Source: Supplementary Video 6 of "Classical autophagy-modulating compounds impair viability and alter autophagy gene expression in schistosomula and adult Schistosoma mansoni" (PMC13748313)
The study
The authors expose juvenile larvae (schistosomula) and adult worms of the blood fluke S. mansoni (BH strain) in culture to compounds that induce or inhibit autophagy in other organisms, and assess viability, appearance, movement and gene expression.

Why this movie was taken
It is one of a set recording schistosomula after 120 h in medium, DMSO or a test compound. The larvae were made by mechanically transforming cercariae, cultured for 3 days, then incubated at about 100 per well. The supplement's list gives this movie as wortmannin (a PI3K inhibitor) at 100 µM; the main text's wording could instead mean spautin-1, so the compound is not fully certain. Single panel, transmitted light, inverted microscope with 10× magnification and colour camera; no fluorescent marker is described. Frame interval, clip duration and scale are not given; the 120 h is the incubation before filming, not the length of the movie.

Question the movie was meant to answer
What do the schistosomula look like after this treatment, and how, if at all, do they move?

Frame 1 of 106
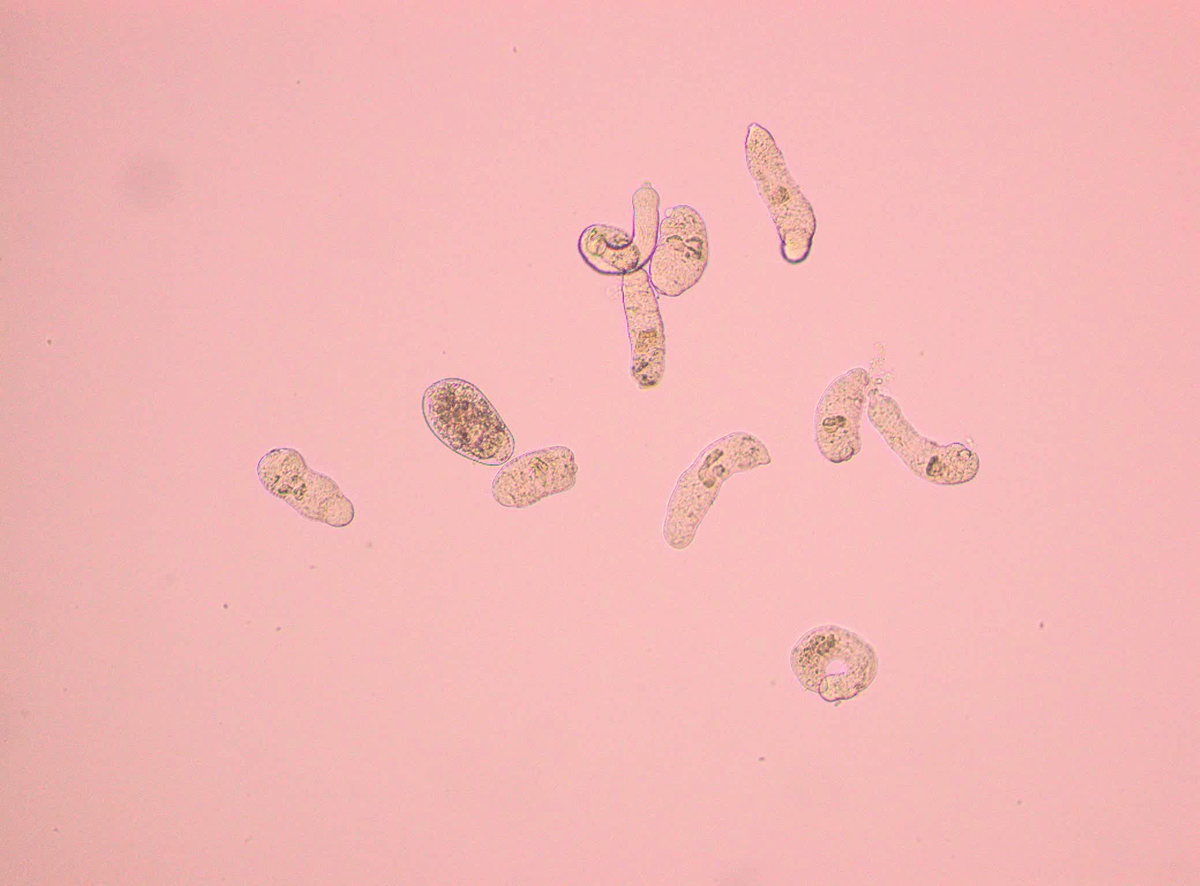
These are schistosomula, the juvenile stage a cercaria becomes once it sheds its tail and converts its surface into a syncytial tegument. Beneath the tegument, circular and longitudinal muscles normally work against the soft body so that the larva lengthens, shortens and bends, with the oral and ventral suckers giving it grip. The blind gut sits inside, and stored and ingested material is recycled partly through autophagy. Wortmannin would block the PI3K lipid signal that starts autophagosome formation, though at 100 µM it probably hits other kinases too; spautin-1, the alternative, would act upstream by destabilising Beclin-1. The test is whether larvae keep their form and motility after 120 h.

Most of the roughly eleven larvae look intact: their bodies are translucent with continuous outlines, and dark material in the midbody probably marks gut contents. They hold varied postures, from slender with a tapered end to bent, constricted, barrel-shaped or curled into a ring, which suggests muscle tone, although a still frame cannot separate active contraction from a fixed posture. One larva differs, being oval, dark and coarsely granular throughout, and is probably dying or dead. Particles beside two neighbouring larvae could be regurgitated gut contents, shed surface or debris.

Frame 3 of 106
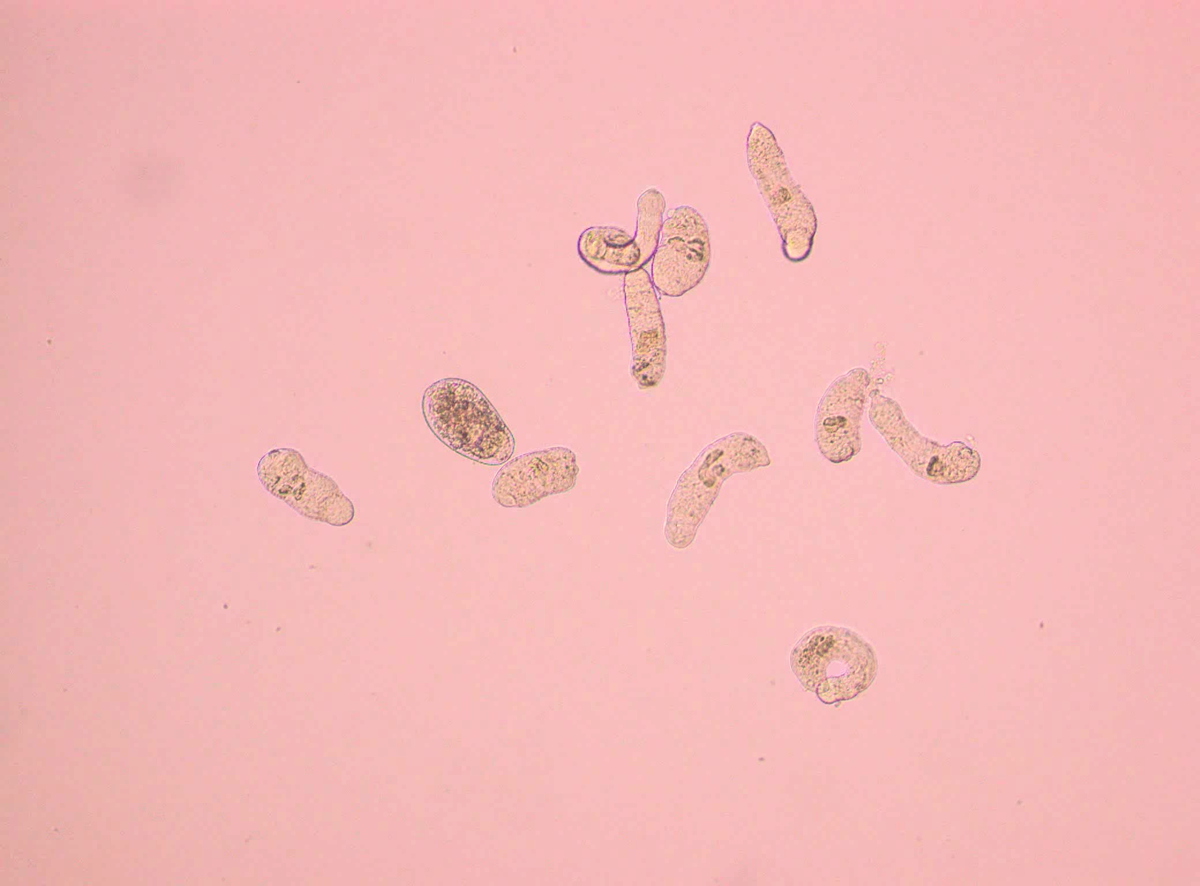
At least one larva still has working body-wall muscle after 120 h. In the cluster, the J-shaped animal draws its upright free end back slightly and rounds the tip, while its hooked end flattens and closes. Because the two ends change shape differently, this is contraction within the body rather than passive drift, probably longitudinal muscle shortening the free end and bending the hook tighter. The oval larva beside it shifts slightly and its dark gut outline changes a little; it may be contracting itself or simply being nudged. The tapered larva nearby also makes a slight adjustment of its ends.

The rest, including the ring-shaped, barrel-shaped and constricted larvae, hold their postures, and the dark granular one stays still, which fits the suspicion that it is dead. With only a very short stretch of unknown duration observed, stillness cannot yet be read as paralysis, since living schistosomula also pause between contractions.

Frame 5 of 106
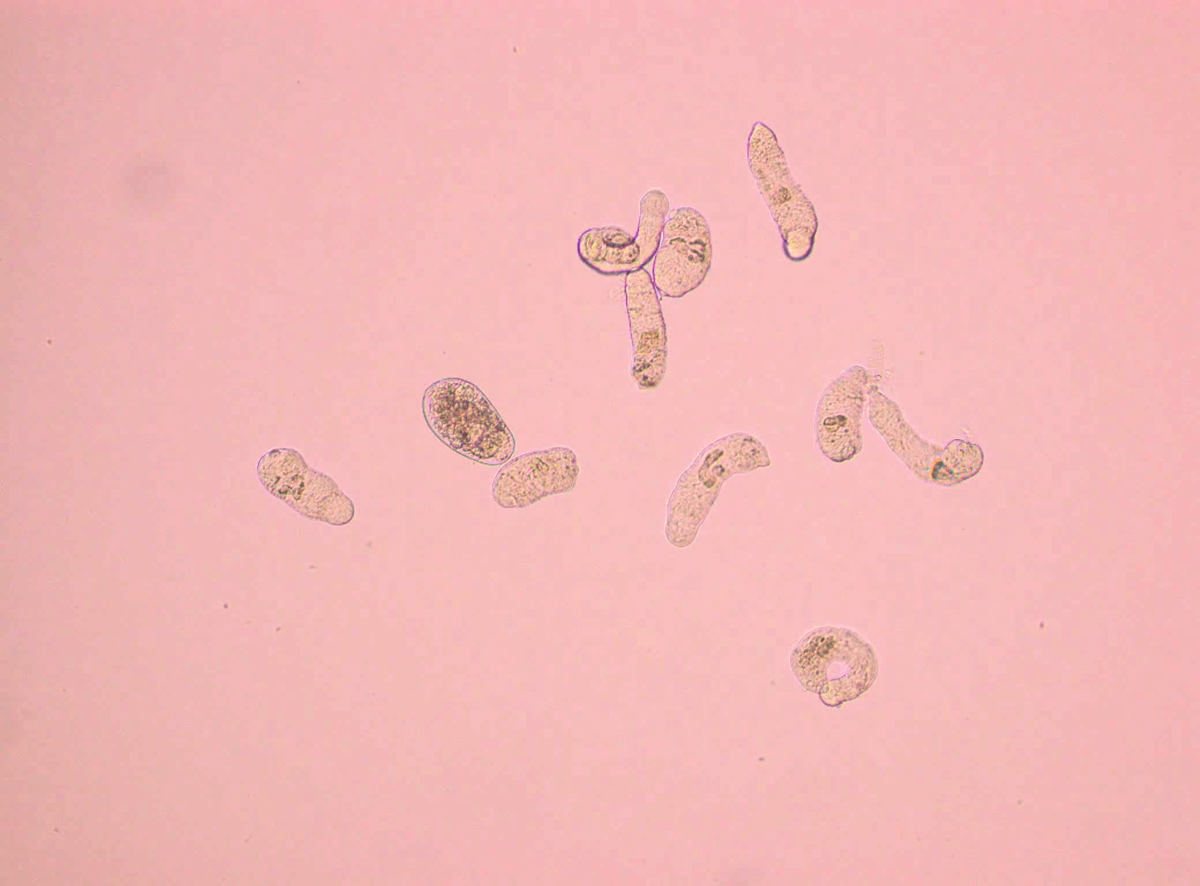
Muscle activity now shows in a second animal. The slender larva beside the particles bends its far end up into a rounder, tighter hook, while its dark gut material moves toward the bend and takes on a wedge shape. The opposite end stays nearly in place, so this is local bending, probably longitudinal muscle shortening along the inner side of the hook and squeezing the fluid-filled gut. The particles at its other end rearrange slightly, perhaps stirred by the movement; no fresh release is visible.

In the cluster, the J-shaped larva swings its free end slightly toward the oval neighbour, which shifts the same way; that favours nudging over a contraction of its own. The ring-shaped larva's central gap lengthens a little, a possible small relaxation of its curl.

The constricted larva, its barrel-shaped neighbour and the dark granular one hold their form. The movement so far is bending on the spot, without crawling.

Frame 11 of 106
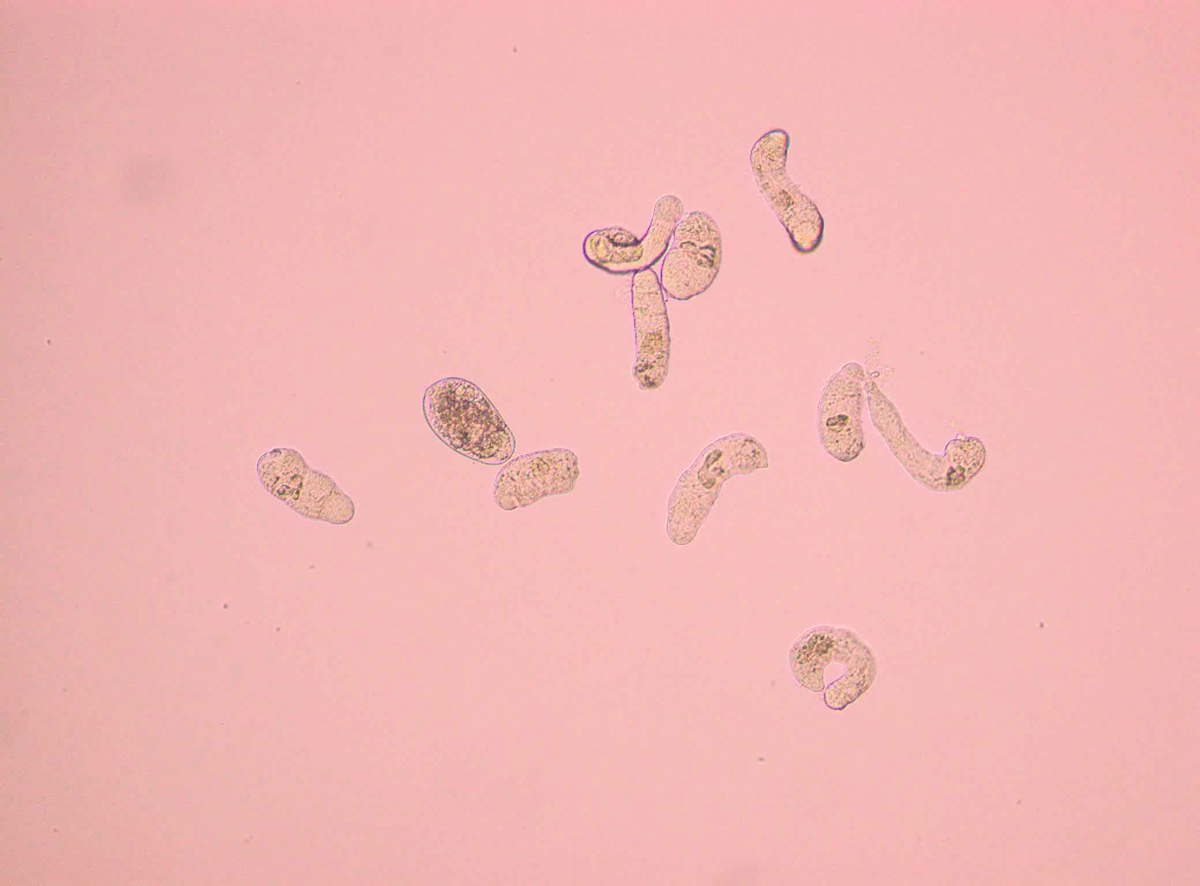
The tapered larva beside the cluster now contracts clearly, making it the third animal with convincing muscle activity. Its pointed end withdraws and rounds while the stretch of body behind that end bends sideways, most of it late in this interval. One-sided longitudinal muscle shortening would explain both; the darker rims at its ends may mean they tilt out of focus.

The ring-shaped larva uncurls slightly: its overlapping ends slide apart and its closed gap opens, which supports the earlier suspicion of relaxation. The slender hooked larva draws its straight part thinner and slightly longer, probably by circular muscle squeezing, and its gut contents change from a wedge to a rounder, lobed mass. In the cluster, the J-shaped larva leans further toward the oval one, which tilts and shifts with it, as expected from pushing.

The constricted, barrel-shaped and dark granular larvae remain essentially still. Movement among the survivors is local, with no sustained crawling, so contractility persists, but unevenly across the group.

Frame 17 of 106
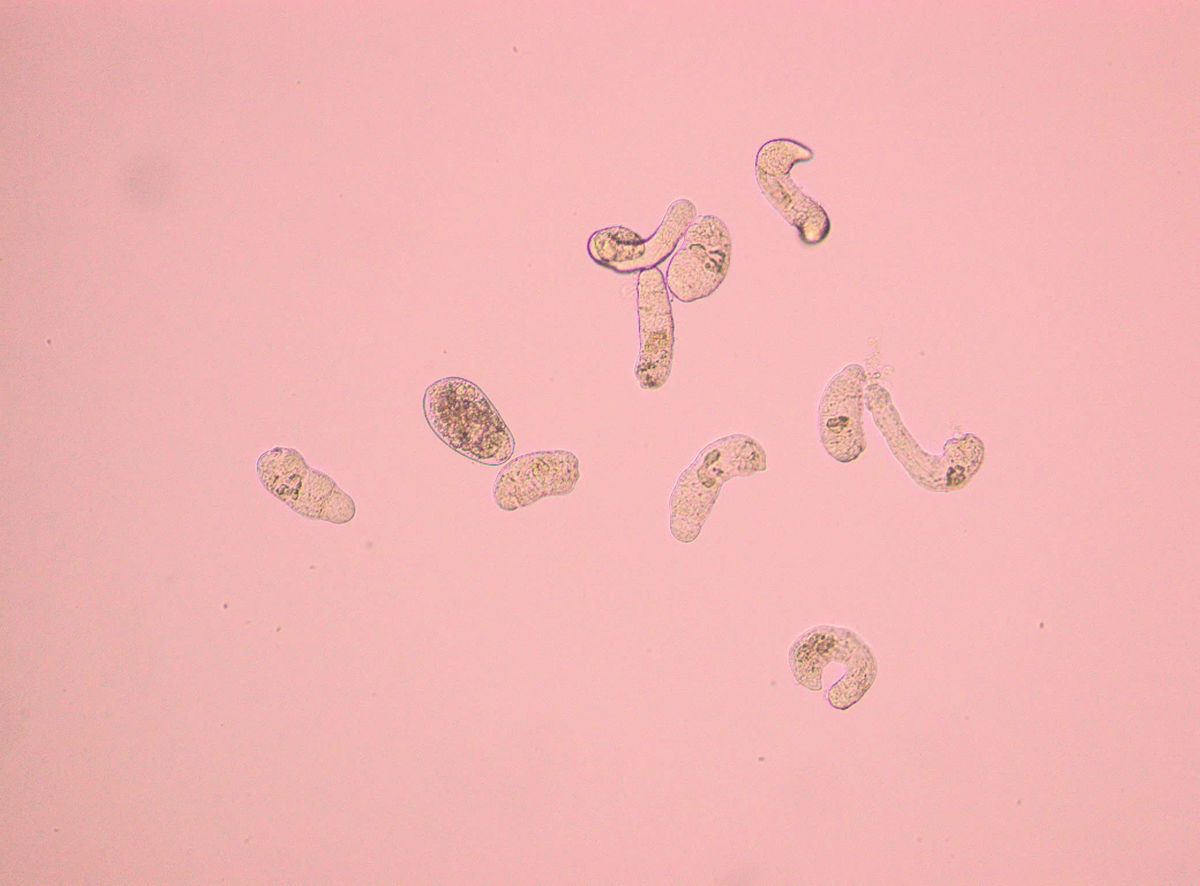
The tapered larva beside the cluster carries its one-sided contraction further, curling its far end into a sharp hook with a pointed tip. Most of the curl forms early and is then held while the opposite end shifts slightly, so longitudinal muscle on the inner side probably shortens and stays tense.

The slender larva next to the particles now pulls in its thin tip, which becomes blunt and wider as its hooked end stays nearly fixed. Longitudinal shortening there would reverse the earlier stretching, suggesting both muscle layers still work in this animal. The particles stay behind and show no clear increase. The bent larva with the dark gut becomes another likely mover: it shortens by about 4% as its lower end draws in and rounds, probably by longitudinal muscle, with a shallow constriction that suggests a local circular squeeze.

The ring-shaped larva opens a little more. The J-shaped larva keeps leaning on the oval one, whose gut outline now reshapes as well as shifts, so some contraction of its own is possible. The dark granular larva remains still, and no animal crawls away.

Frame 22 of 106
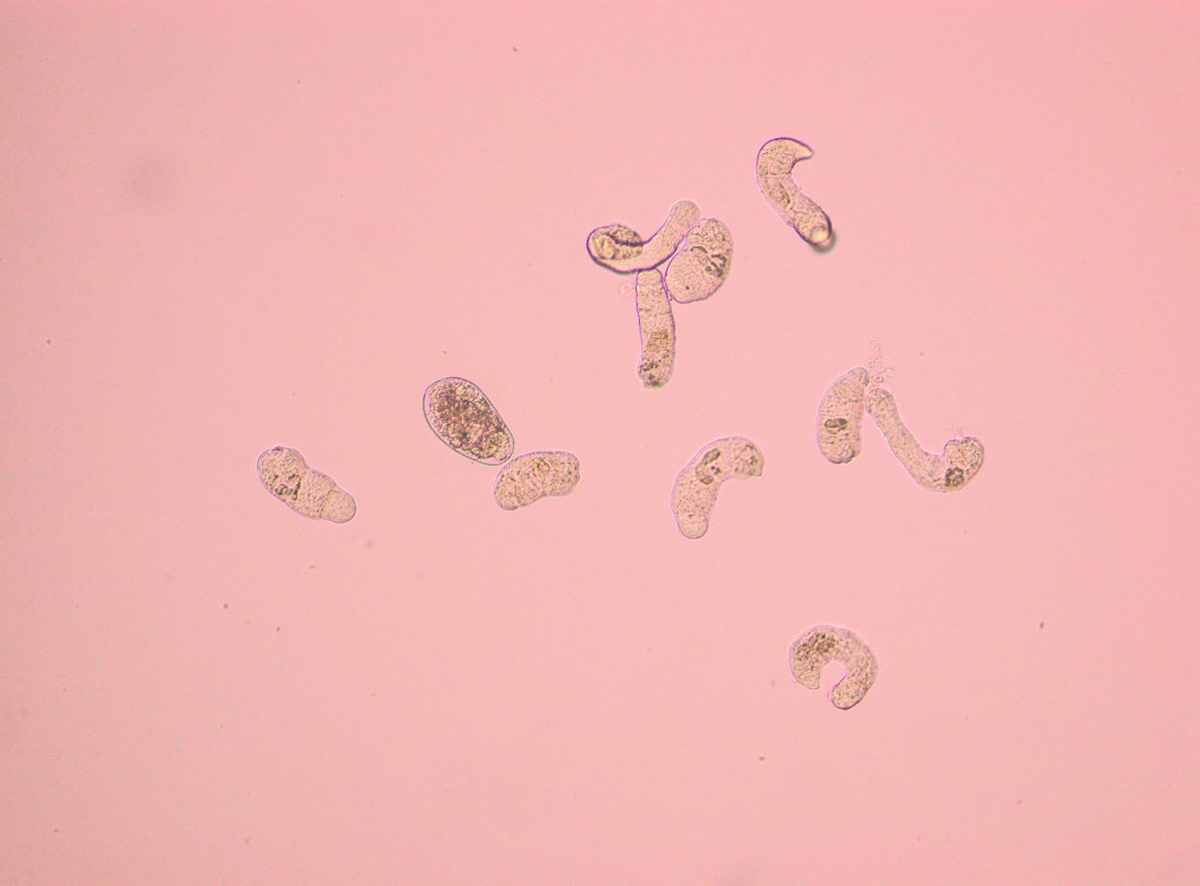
The bent larva with the dark gut now contracts clearly, which makes it a convincing mover. Its body shortens by about 8% and thickens as the lower end draws in toward the fixed, gut-bearing bend, so longitudinal muscle is probably pulling that half together.

The tapered larva beside the cluster keeps its hook clenched while its opposite end works separately. That end narrows and pushes outward over several frames, probably because circular muscle squeezes it longer as longitudinal muscle holds the hook. Its bright tip and shifting dark rim suggest it also tilts out of the focal plane, so some of the apparent lengthening could be tilt.

The kidney-shaped larva beside the particles leans slightly toward the slender larva, and its dark gut spot flattens, a small change that could be its own contraction or a slight roll. The slender larva pulls its blunt tip back a little further, and its gut contents round up near the hook.

The J-shaped larva largely holds its posture, while the straight larva below it swings slightly. The dark granular, barrel-shaped and constricted larvae show no convincing contraction, and none crawls.

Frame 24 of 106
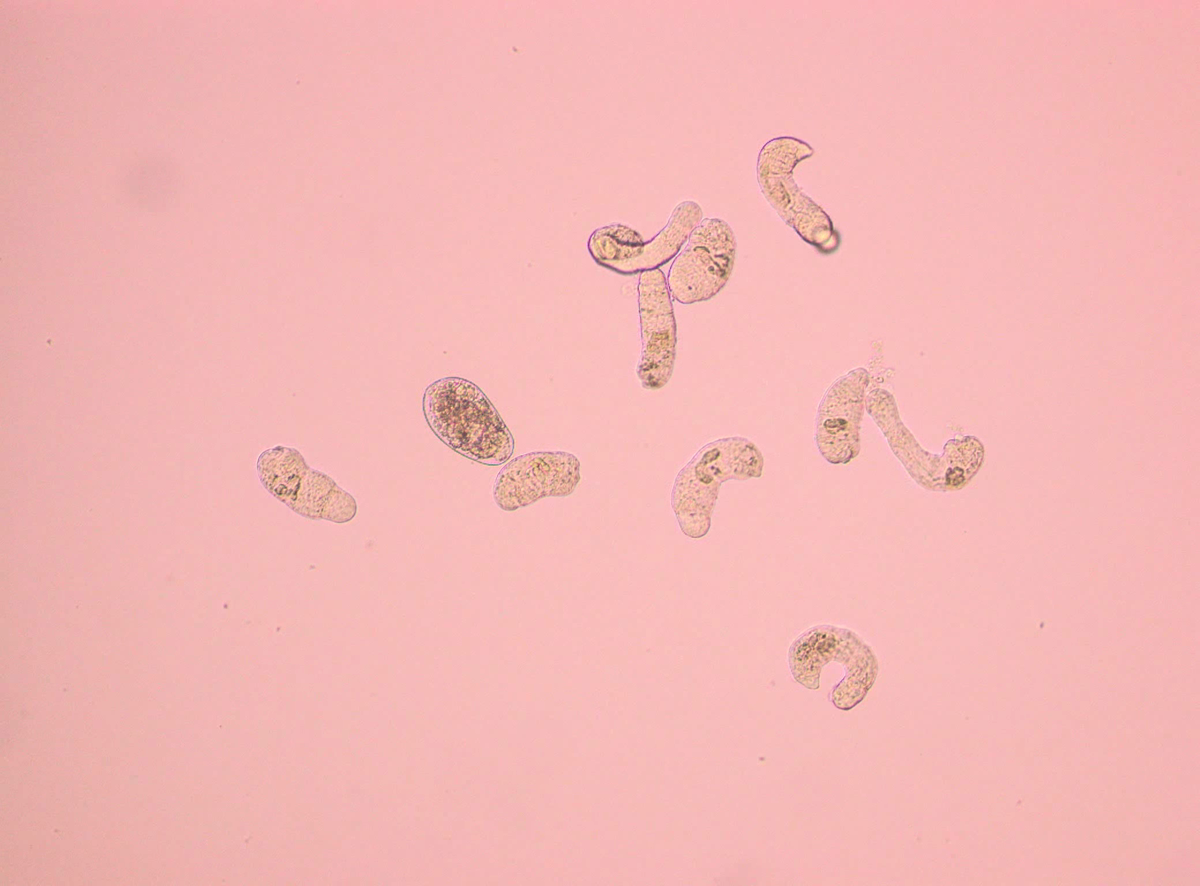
The tapered larva beside the cluster continues the only clear action in this short interval. It keeps its hook clenched while its opposite end pushes a little further out and its bright tip forms a more distinct rounded knob. Circular muscle squeezing that end forward would fit, with the hook held by sustained longitudinal tension. The knob could be an extending sucker-bearing end, but its bright centre and dark rim mean tilt out of focus could still account for part of the change.

In the cluster, the J-shaped, oval and straight larvae shift together by a very small amount, more likely through their contact than by separate contractions. The bent larva draws its lower end in marginally. The constricted larva keeps its waist and its gut pattern unchanged, so that shape looks like a held posture rather than a travelling contraction wave. The dark granular larva is still inert, and no animal crawls.

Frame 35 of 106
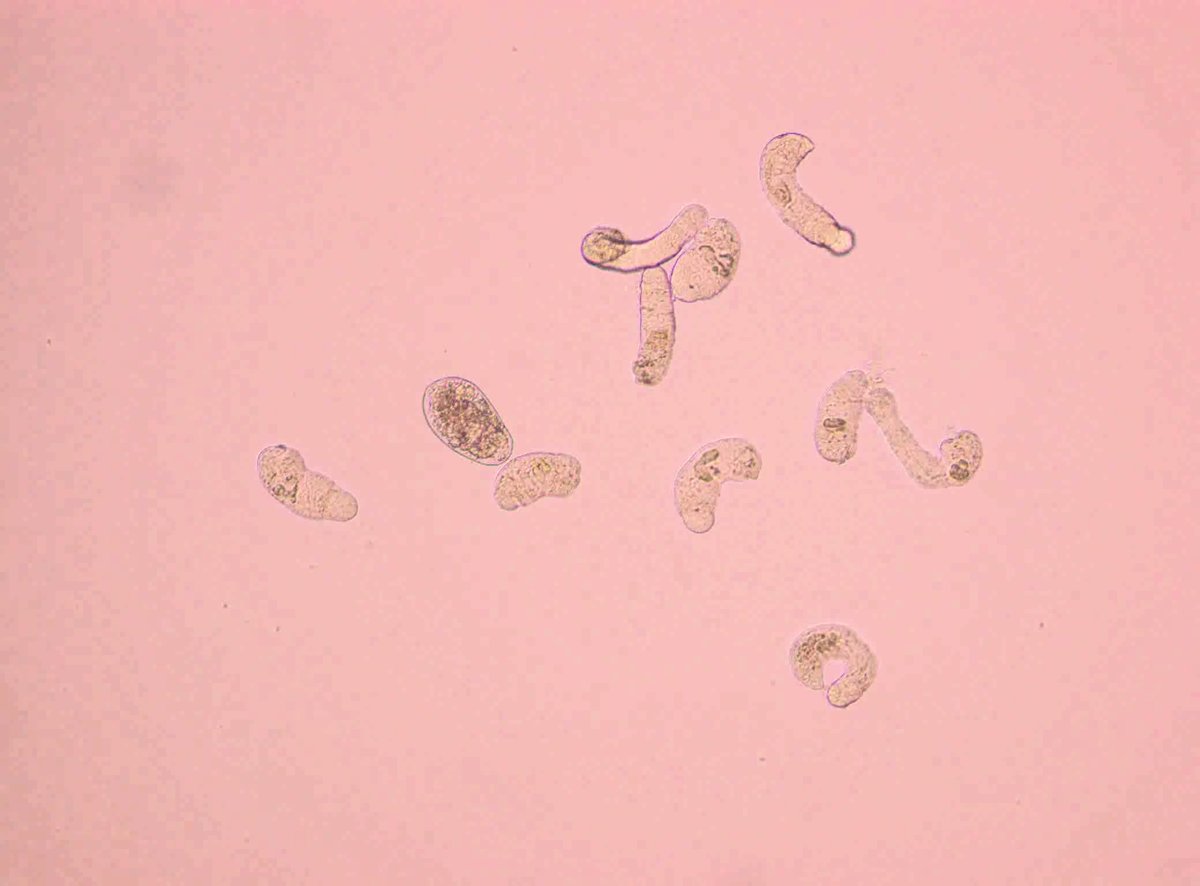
The ring-shaped larva reverses its earlier uncurling: its two ends draw together until they almost meet around a small central space. Longitudinal muscle on the inner side has probably shortened again, so this animal now counts as a convincing mover that can both relax and contract.

The tapered larva beside the cluster keeps its hook while its opposite end swings outward, and the knob becomes a distinct, narrower tip continuous with the body. That strengthens the case for a real protrusion, though the fading dark rim suggests the end is also levelling into focus, which would add apparent length.

The J-shaped larva begins to unfold. The part folded back over its body grows shorter while the bend itself moves outward, so relaxation of the longitudinal muscle that held the fold is likely; its free end stays pressed against the oval neighbour, which shifts with it. The bent larva shortens by a further 8% or so and thickens, continuing its longitudinal contraction, and the slender larva's hook rounds up a little. The dark granular larva remains inert, the constricted and barrel-shaped ones barely change, and no animal crawls.

